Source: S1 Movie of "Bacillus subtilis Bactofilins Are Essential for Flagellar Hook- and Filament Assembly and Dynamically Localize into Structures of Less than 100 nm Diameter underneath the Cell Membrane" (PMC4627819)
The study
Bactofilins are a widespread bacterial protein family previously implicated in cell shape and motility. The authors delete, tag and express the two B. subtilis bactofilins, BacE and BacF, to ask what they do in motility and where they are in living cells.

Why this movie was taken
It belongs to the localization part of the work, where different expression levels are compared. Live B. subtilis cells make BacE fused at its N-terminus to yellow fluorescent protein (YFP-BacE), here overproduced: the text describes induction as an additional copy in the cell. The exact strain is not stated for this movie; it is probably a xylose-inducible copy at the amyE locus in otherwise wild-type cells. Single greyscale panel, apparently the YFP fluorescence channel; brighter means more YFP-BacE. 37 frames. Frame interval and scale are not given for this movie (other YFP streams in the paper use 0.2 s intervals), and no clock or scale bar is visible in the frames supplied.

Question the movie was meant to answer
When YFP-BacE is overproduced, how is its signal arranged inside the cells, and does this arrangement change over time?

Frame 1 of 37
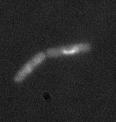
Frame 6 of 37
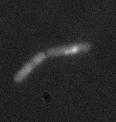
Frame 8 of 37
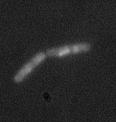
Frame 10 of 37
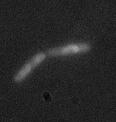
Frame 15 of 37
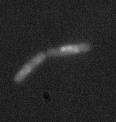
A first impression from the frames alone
The assembly keeps one axial address after switching to the opposite side of the rod. Frames: the bright focus or bend sits at about 0.6 to 0.7 of the cell length from the junction in frames 2-6, on the first side or near the axis. It sits at nearly the same axial position in frames 19-37, on the opposite edge. In frames 8 and 17 a rounder patch lies there while the bar lies elsewhere. The notes treat the far limit as unmoving, but not the return of the densest part to one axial position across the side switch. Inference: the position may be set by something that acts along the whole circumference or cross-section, such as a nucleoid edge, a crowded ribosome-rich zone, a curvature or envelope feature, or an early septum, and not by one spot on the membrane. Simple geometry (a bundle too long to go further) is the main alternative.

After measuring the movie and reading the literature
Moving protein bar beside a fixed patch
In one bacterium overmaking the cytoskeletal protein BacE, a bright bar slides and changes sides while a dimmer patch seems to stay put about two thirds of the way along the cell, so the apparent 'return to one address' is probably partly two objects overlapping.

The tests that would name a cause come first because they could not be run: there is no DNA, membrane or FtsZ label, no z-stack, and no second bar-containing cell. The test the first reader proposed came out against the idea. The bar's axial SD is 3.5 px and its transverse SD 2.3 px, and only 1 of 8 BacE foci tracked in S4 and S5 varied less along the cell than across it.

The apparent address is nevertheless real in raw brightness. The brightest point lies at 34-35 px in 5 of 5 frames from 2 to 6, and at 31.5-36 px in 18 of 19 frames from 19 to 37, with 14 of those on the other side of the cell. Drift, saturation and repeated frames do not explain this.

Part of that constancy comes from something else. A dim patch at 35.5-36.2 px, usually close to the midline, was fitted in 9 frames. In 2 of them, frames 8 and 17, it stands apart from the withdrawn bar across a gap near haze level. When a static template is subtracted, only 2 of 5 and 13 of 19 frames keep their peak at the address, although early frames may be over-subtracted. The patch is wider across the cell than the bar (6.5 vs 3.3 px), so it is out of focus or nearly cell-wide.

The bar's outer edge stays at or below 37.5 px in 37 of 37 frames, but it came close in only three visits, one on the first side and two on the second. That is too few to show a barrier. In frames 32-37 the tip is bright while off the patch, so overlap is not the whole story. The neighbour, which has no bar, also shows lasting axial unevenness. No constriction marks the site. One bent assembly with a thin or out-of-focus section remains possible.

No bar was seen in the five other movies opened, so repetition was not fairly tested. The source paper reports that S1 filaments are mobile, and separately that BacE foci rest at the cell centre and change sides. In E. coli, aggregates are known to be confined axially by nucleoids. What is left as new is small: in one cell, a stationary dim patch beside a moving BacE bar. I put the patch being distinct at 65% and its limiting the bar at 25%.

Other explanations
1. One long bent assembly, part out of focus. For: smooth hook in frames 19-28 and a patch wider than the bar. Against: gap in 2 frames (8, 17), and patch excess of 270-290 when the bar is withdrawn. A thin link is not excluded. 0.3.
2. Septum or division site at about 0.67 of the length. For: nearly full-width patch; haze beyond it 17-25% brighter than on the junction side. Against: no constriction (FWHM 8.0 px), off-centre, no membrane stain; tilt could give the haze difference. 0.1.
3. Nucleoid edge or ribosome-rich zone. For: the neighbour shows lasting full-width modulation (82 and 73, trough 55; temporal CV 0.056). Against: broader than the patch; no DNA label. 0.2.
4. Chance from undersampling: 3 visits in 37 frames. About 0.5 as the reason no crossing is seen.
5. Bundle too long to go further: visible length 3.5-11.5 px against about 13.5 px of remaining cell, so it would just fit; but visible length is a projection and the pole tapers, so only weakly disfavoured.
6. Imaging artefact (drift, saturation, splice): rejected.
Shares overlap: some concern what the patch is, others why the bar stops.

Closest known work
Nearest: PMC4627819 (source, opened): same movie; reports mobile filaments, and for foci centre residence and side changes. Left as new: only the separation of a stationary dim patch from the moving bar, in 1 cell.
PMC3636022 (passages opened): E. coli aggregates are confined axially to nucleoid-free space and limited only by the membrane across the width; same kind of behaviour, different species and cargo.
PMC5703909 (passages opened): M. xanthus BacNOP scaffolds at defined sites far off the poles; same family, but a native scaffold rather than an overproduced mobile bar.
PMC9103452 (passages opened): summarises BacE mobile and BacF static; no bars in the passages read.
PMC13649987 (passages opened): warns that xylose induction may exaggerate foci; no bars in the passages read.
PMC10536567 (abstract opening only): B. subtilis aggregates follow nucleoid occlusion.

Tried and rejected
First reader's test (axial variance smaller than transverse): came out against it for the bar (3.5 vs 2.3 px) and for 7 of 8 BacE foci in S4/S5. Artefacts: drift, saturation and duplicate frames rejected. Haze correlation across the patch (r = -0.01): noise-dominated, uninformative. Patch fits in frames 31 and 33-37: unstable, not used. Frame 32 fit (s 35.6, T 2.2) agrees axially but not transversely. Window search for the patch in all 37 frames: kept as support only; the same kind of maximum search in the neighbour gave SD 1.6 px, so some axial constancy arises without a bar. Static-object control: S2 BacF foci, median rms displacement 0.66 px, local search biased towards small motion. Straight-line neighbour profile replaced by a midline profile. Unrestricted S4/S5 peak tracking jumped between foci and was replaced by local tracking, whose weak foci are less reliable.

